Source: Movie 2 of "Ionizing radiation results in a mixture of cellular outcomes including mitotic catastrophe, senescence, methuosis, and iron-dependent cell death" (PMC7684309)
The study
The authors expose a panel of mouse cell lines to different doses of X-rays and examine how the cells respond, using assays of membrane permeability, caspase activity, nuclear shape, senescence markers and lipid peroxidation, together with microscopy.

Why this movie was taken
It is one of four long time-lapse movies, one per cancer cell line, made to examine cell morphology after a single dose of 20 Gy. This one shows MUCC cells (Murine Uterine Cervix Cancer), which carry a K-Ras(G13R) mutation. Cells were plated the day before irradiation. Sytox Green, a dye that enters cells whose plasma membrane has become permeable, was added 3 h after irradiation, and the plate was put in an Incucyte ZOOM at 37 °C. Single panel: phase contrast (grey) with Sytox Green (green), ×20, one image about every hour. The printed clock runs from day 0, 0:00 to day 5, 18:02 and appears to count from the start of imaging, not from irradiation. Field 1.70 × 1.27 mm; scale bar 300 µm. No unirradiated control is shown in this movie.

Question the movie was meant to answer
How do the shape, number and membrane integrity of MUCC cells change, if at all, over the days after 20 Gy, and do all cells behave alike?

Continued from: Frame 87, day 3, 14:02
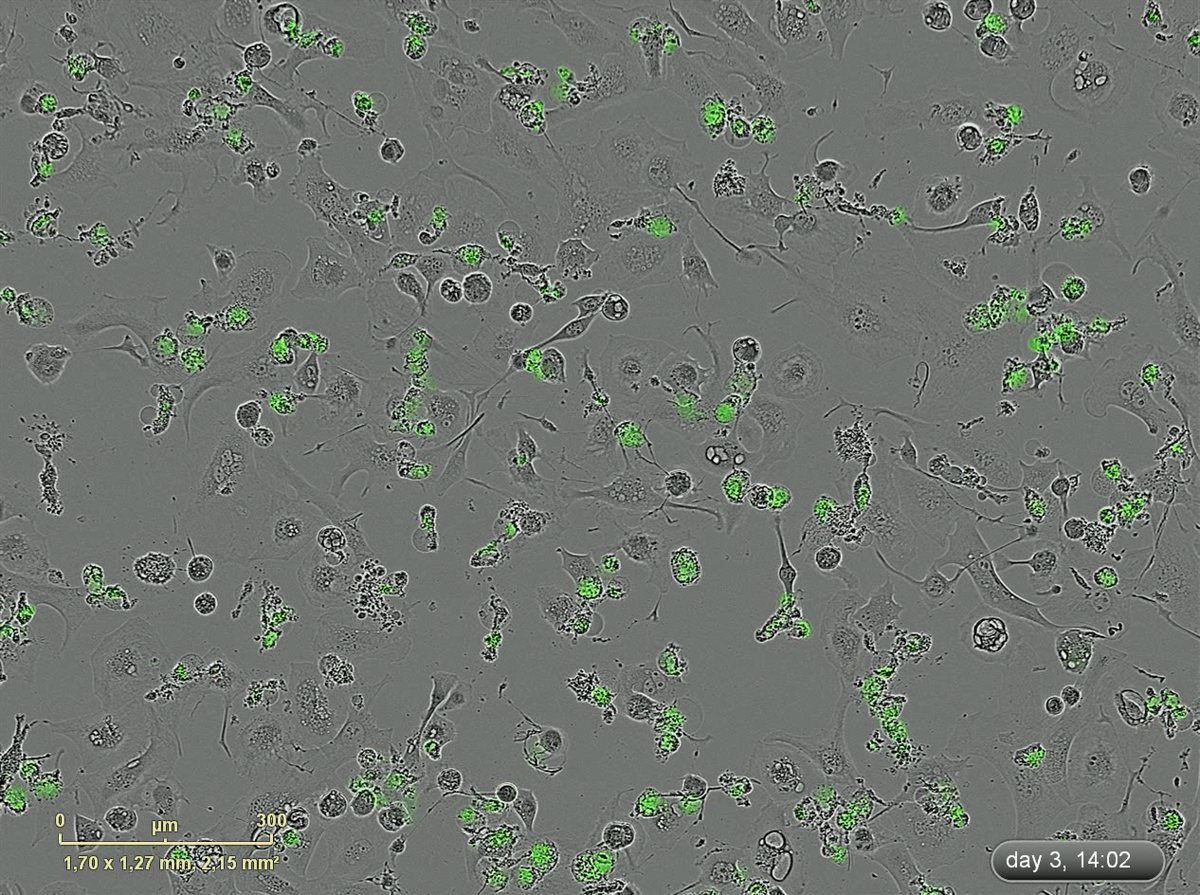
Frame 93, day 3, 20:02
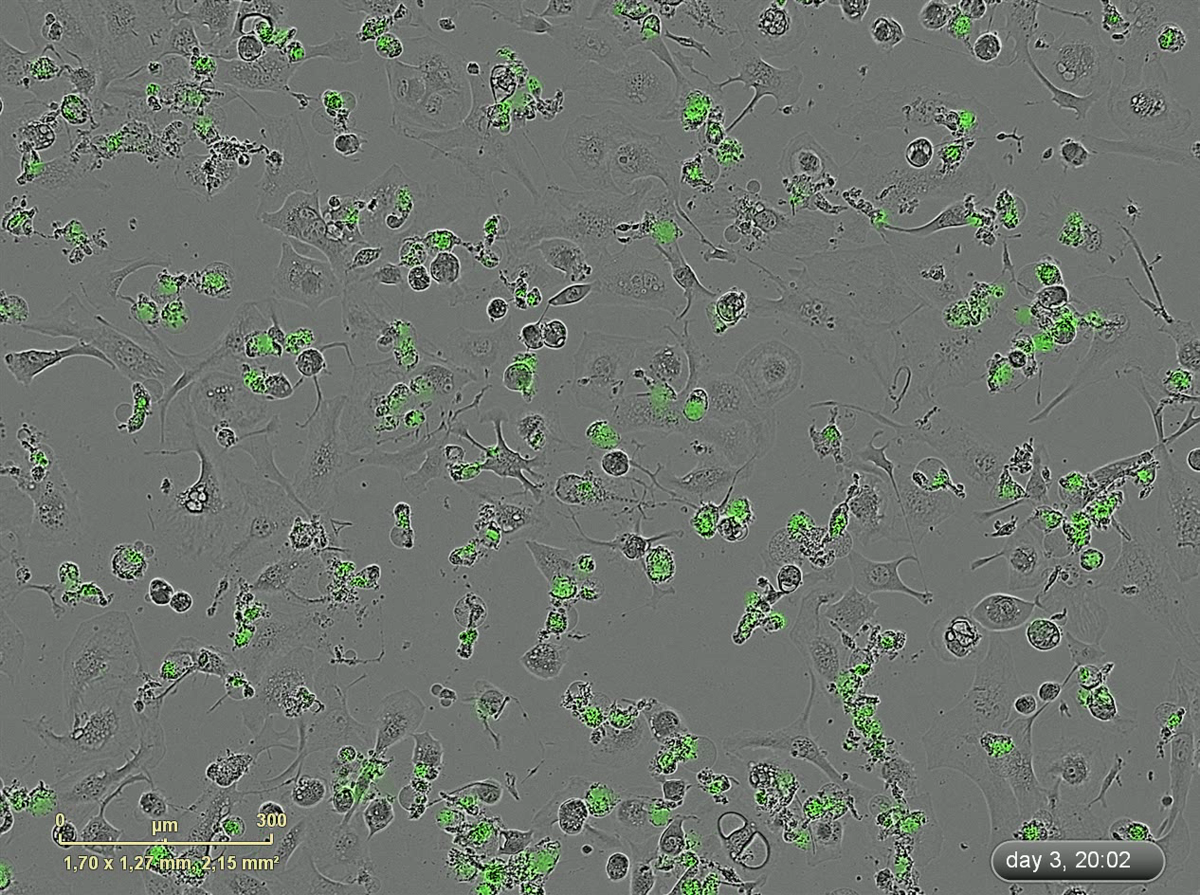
The irradiated MUCC cells continue to split between execution and recovery, with no new population-wide phase. Two clusters that were fresh and unstained at 14:02, right of centre and at far left, are now Sytox-positive; the first stained around 19:02, so its membrane failed about five hours after collapse. The lag is not fixed: a long flat cell near the centre turned granular by 17:02, then drew in to a broad oval that was stained by 19:02 without breaking into compact bodies. It may have died by a more lytic route, or lost its membrane early in apoptosis.

Just right of its lower centre, a flat cell with large bright vacuoles lost them by 17:02 and stayed spread and unstained, so vacuolation can be reversible.

Two cells tried to divide and failed. Farther right, a large smooth round cell at 17:02 was two rounded bodies at 18:02, one lumpy body at 19:02 and one flat cell at 20:02. At lower right, a flat cell drew into an oval at 18:02, became two lobed bodies at 19:02 and was a single lens-shaped cell at 20:02. Cleavage that reverses would add nuclei without adding cells, one likely source of the giants.

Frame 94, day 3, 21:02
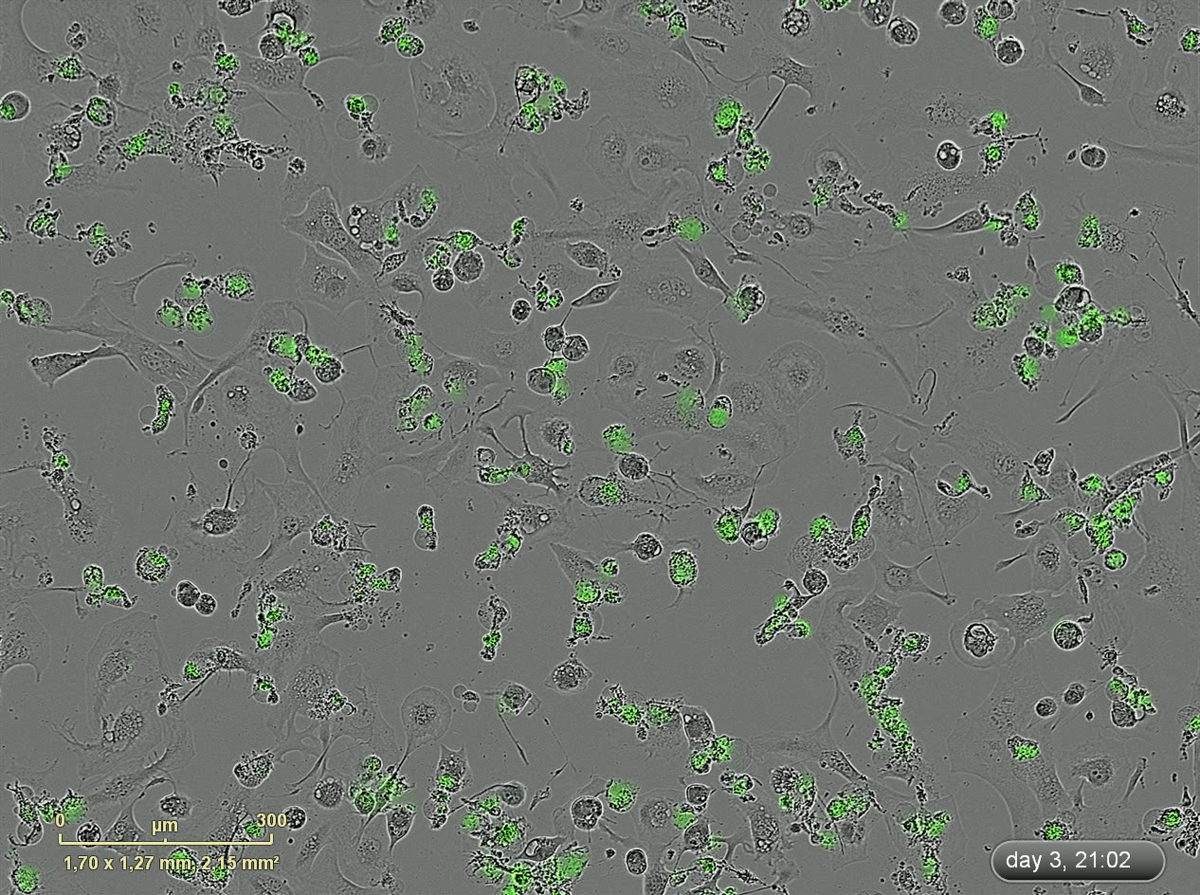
The surviving MUCC cells keep remodelling their adhesion in both directions, with no new wave of death. Near the centre, a tethered cell drew in most of its processes and rounded up beside a Sytox-positive corpse. Below it, a spread cell pulled in its thin margin and turned granular. Both still exclude Sytox, so collapse, mitotic entry and temporary detachment all remain possible.

Other cells went the opposite way. A compact cell near the star-shaped survivor flattened and regained a thin skirt. The lens-shaped cell at lower right, which had been two lobed bodies two hours earlier, flattened as one broad, granular cell, fitting exit from mitosis after a failed cleavage. Its heavily vacuolated neighbour keeps a thin skirt around its dark core, now smoother-edged and wider. This is either spreading or membrane ballooning; it is unstained, so membrane rupture is not evident. Most older stained remnants stay in place over this hour.

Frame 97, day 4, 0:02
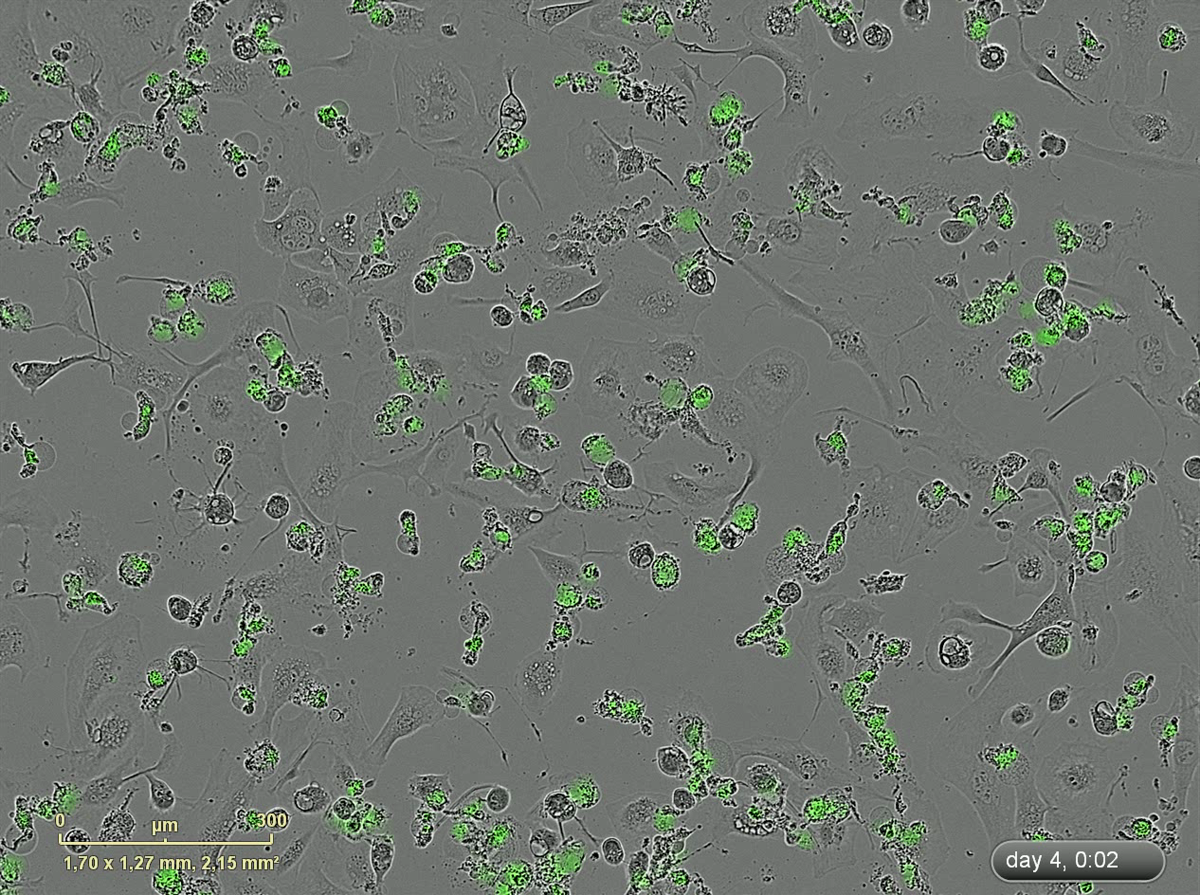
The irradiated MUCC cells are still dying one at a time, and several enlarged, flat survivors collapsed in these three hours. In the upper centre, a long flat cell turned granular by 22:02, and a broad cell above it was a dark, fragmented cluster by 23:02. Below, a flat cell beneath two older corpses drew in between 22:02 and 23:02. All three remain largely Sytox-negative, so membrane leakage again lags collapse.

Recovery continues alongside. In the lower centre, a contracted, granular cell steadily respread while its vacuoles became prominent, so granularity and vacuolation do not predict death. The vacuolated cell at lower right kept its pale skirt throughout, its edge turning from a smooth disc to a ragged fan and back to a wide disc by 0:02; an edge that remodels like this favours spreading over the membrane ballooning I considered. Its neighbour became strongly branched yet stayed unstained, probably through uneven adhesion and contraction. The tethered central cell remains round after three hours, with a small clear vacuole at its edge, still undecided between arrest, detachment and death.

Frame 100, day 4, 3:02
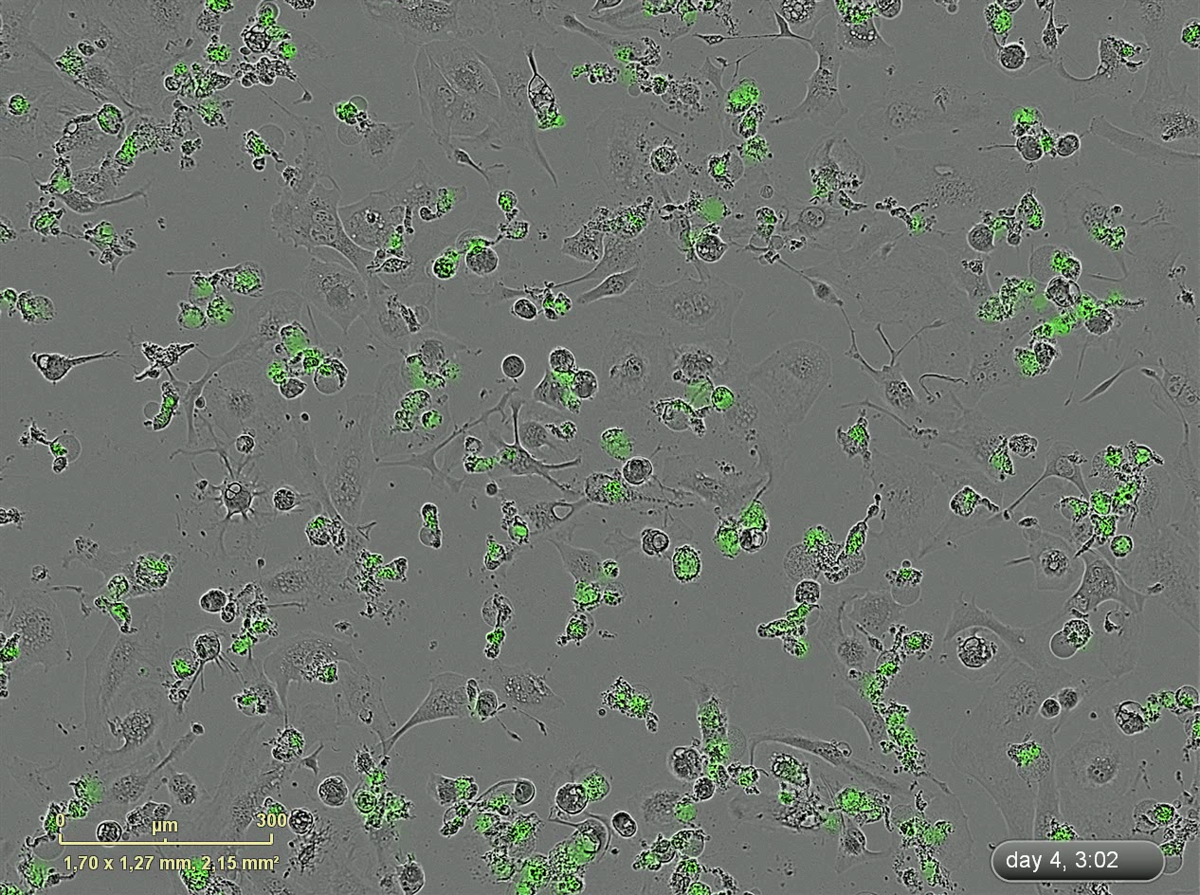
The irradiated MUCC cells are still dying singly, and corpses from the last interval are moving from collapse to membrane failure. Below the two older corpses near the centre, a contracted, granular cell ballooned into a pale vesicle by 1:02, and a dark cluster farther right swelled in the same hour. Traces of Sytox now mark both, and more of the upper-centre cluster is stained. Swelling before staining fits secondary necrosis. At far left, a spread cell collapsed within an hour and still excludes Sytox two hours later.

Survivors keep reshaping. A star-shaped upper-centre cell drew in its arms and was round by 2:02, while a round, tethered cell at left grew stout radial processes, probably respreading. The long cell right of centre thinned into two unstained bodies joined by a strand: opposing traction may be tearing off a fragment, or two overlapping cells may be separating. The tethered central cell, round for about six hours, remains unstained, making an ordinary mitosis less likely.

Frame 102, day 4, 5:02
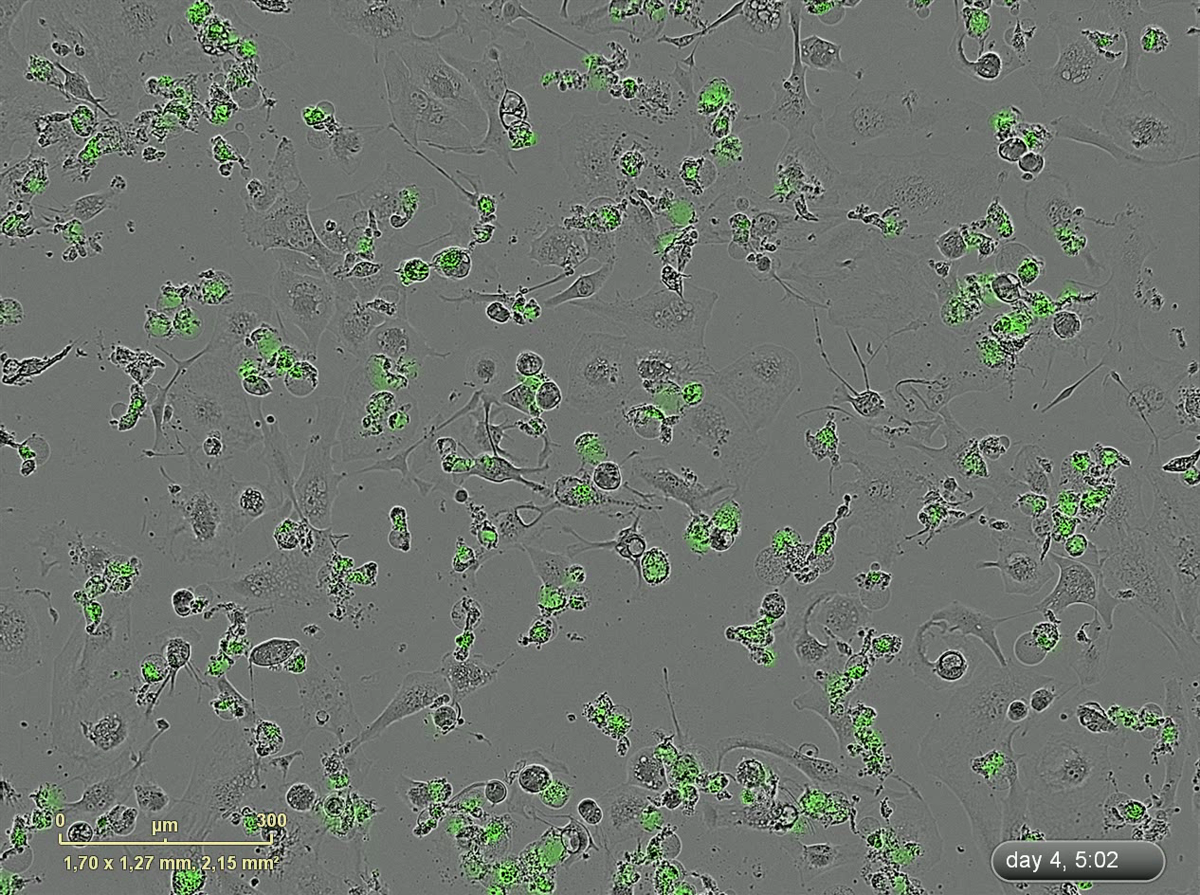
The irradiated MUCC cells are still choosing singly between recovery and death, and long rounding can be reversed. The undecided tethered cell beside a Sytox-positive corpse near the centre, round for about eight hours, began putting out processes by 4:02 and was branched and unstained by 5:02, still apparently one cell. Inside it lies a clear, ring-edged vacuole, about 17 µm across at 3:02. Mitotic slippage or restored adhesion fits; chromosomes are unmarked. At left, the cell with stout radial processes flattened into a broad granular cell, confirming the respreading I had suspected.

Elsewhere, a tailed cell at far left and a round upper-centre cell became dark and knobbly by 4:02, still largely excluding Sytox. By contrast, a granular, round cell left of the upper centre seems to become Sytox-positive between 3:02 and 5:02 while remaining round, although a stained remnant lies against it. That could be a more lytic death or late leakage from an already dead cell, so bleb-then-leak is common but may not be universal. At lower left, a flat cell contracted to an unstained oval between 4:02 and 5:02, its fate open.

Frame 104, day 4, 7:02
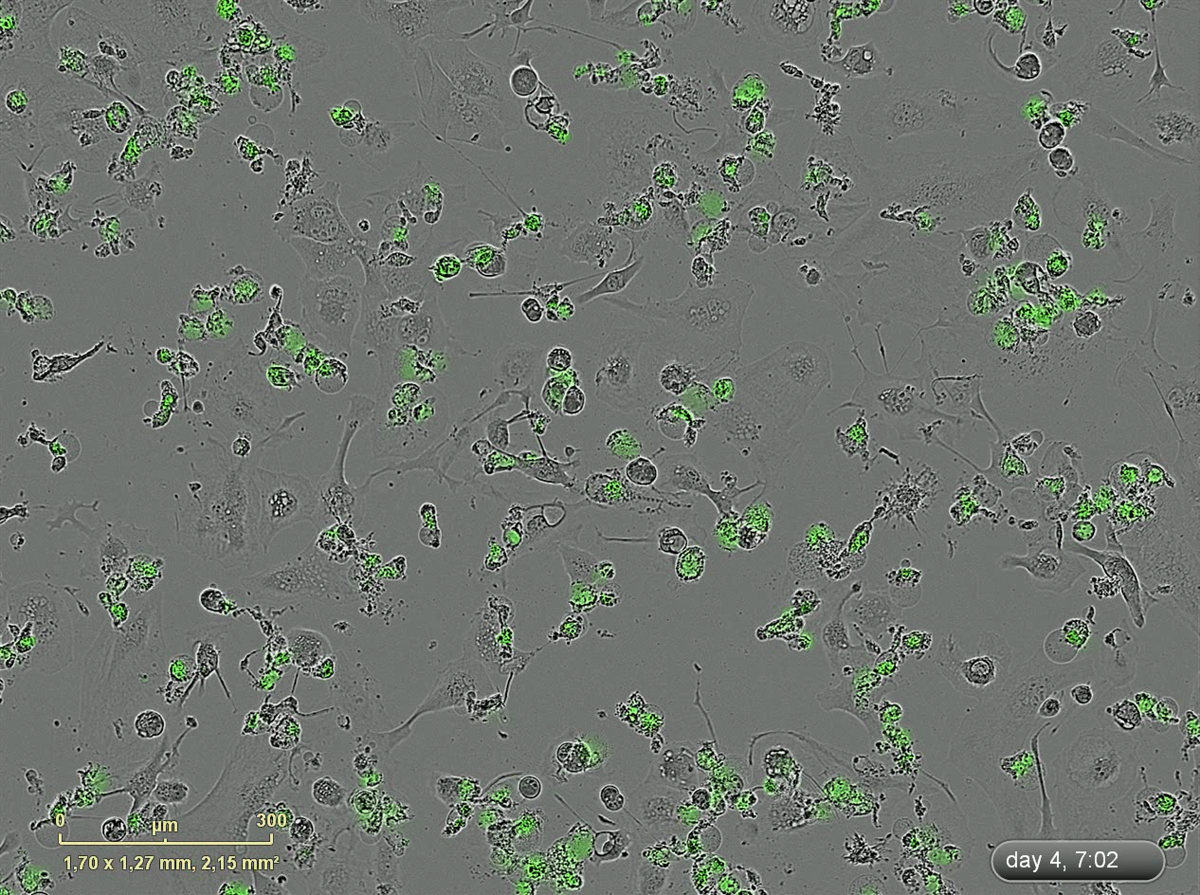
The irradiated MUCC cells keep switching between attachment and collapse, and recovery can itself be temporary. The tethered cell beside the central Sytox-positive corpse was still branched at 6:02 but round again, with one long process, by 7:02. It still excludes Sytox, and its clear vacuole now fills much of the cell body, so its long rounding led only to a brief reattachment so far. Right of centre, a round cell on long tethers flattened by 6:02 into one broad, granular cell, fitting restored adhesion or mitotic slippage; chromosomes are unmarked.

Other cells die abruptly. A long upper-centre cell and a flat cell right of centre were both spread at 6:02 and dark, beaded or spiky clusters by 7:02, largely unstained. A smooth round lower-centre cell turned knobbly over the same two hours. These still fit apoptosis-like execution before leakage. The lower-left oval now looks swollen and granular yet mostly excludes Sytox, so it is probably dying rather than respreading.

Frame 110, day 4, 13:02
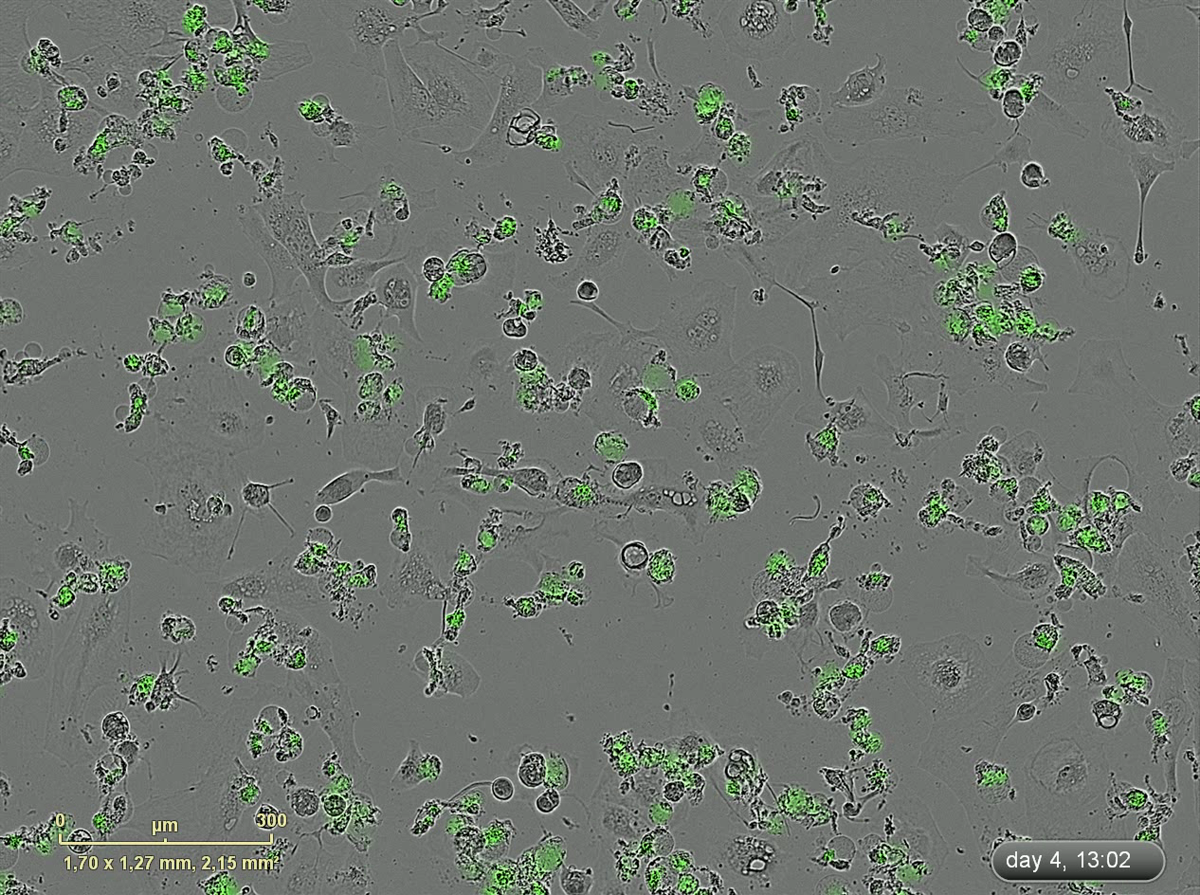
The irradiated MUCC cells go on dying singly, while some survivors cycle repeatedly through contraction and respreading. The tethered cell beside the central Sytox-positive corpse extended thin arms and a skirt again from 9:02, around its clear, ring-edged vacuole, which widened from about 25 µm at 8:02 to 29 µm at 13:02 as the granular cell body thinned around it. Steady growth inside one cell favours a swelling fluid compartment; Sytox stays out. A flat cell just above it developed a chain of bright vacuoles from about 10:02, probably swollen endosomes or macropinosomes, without leaking. In other cells, activated Ras drives large vacuoles from macropinosomes (PMC4329815), so the K-Ras mutation could contribute, but nothing here tests it.

The lower-right cell with the pale disc flattened into a broad, granular cell by 13:02, supporting reversible spreading. Left of centre, a branched cell rounded by 11:02 and was spindle-shaped by 13:02, beside a small round body: shed fragment, unequal division or an unrelated neighbour.

Elsewhere, an upper-centre round cell turned knobbly by 9:02, then ballooned into clear vesicles still largely free of Sytox. This fits post-apoptotic swelling, and shows that ballooning can precede dye entry by hours.

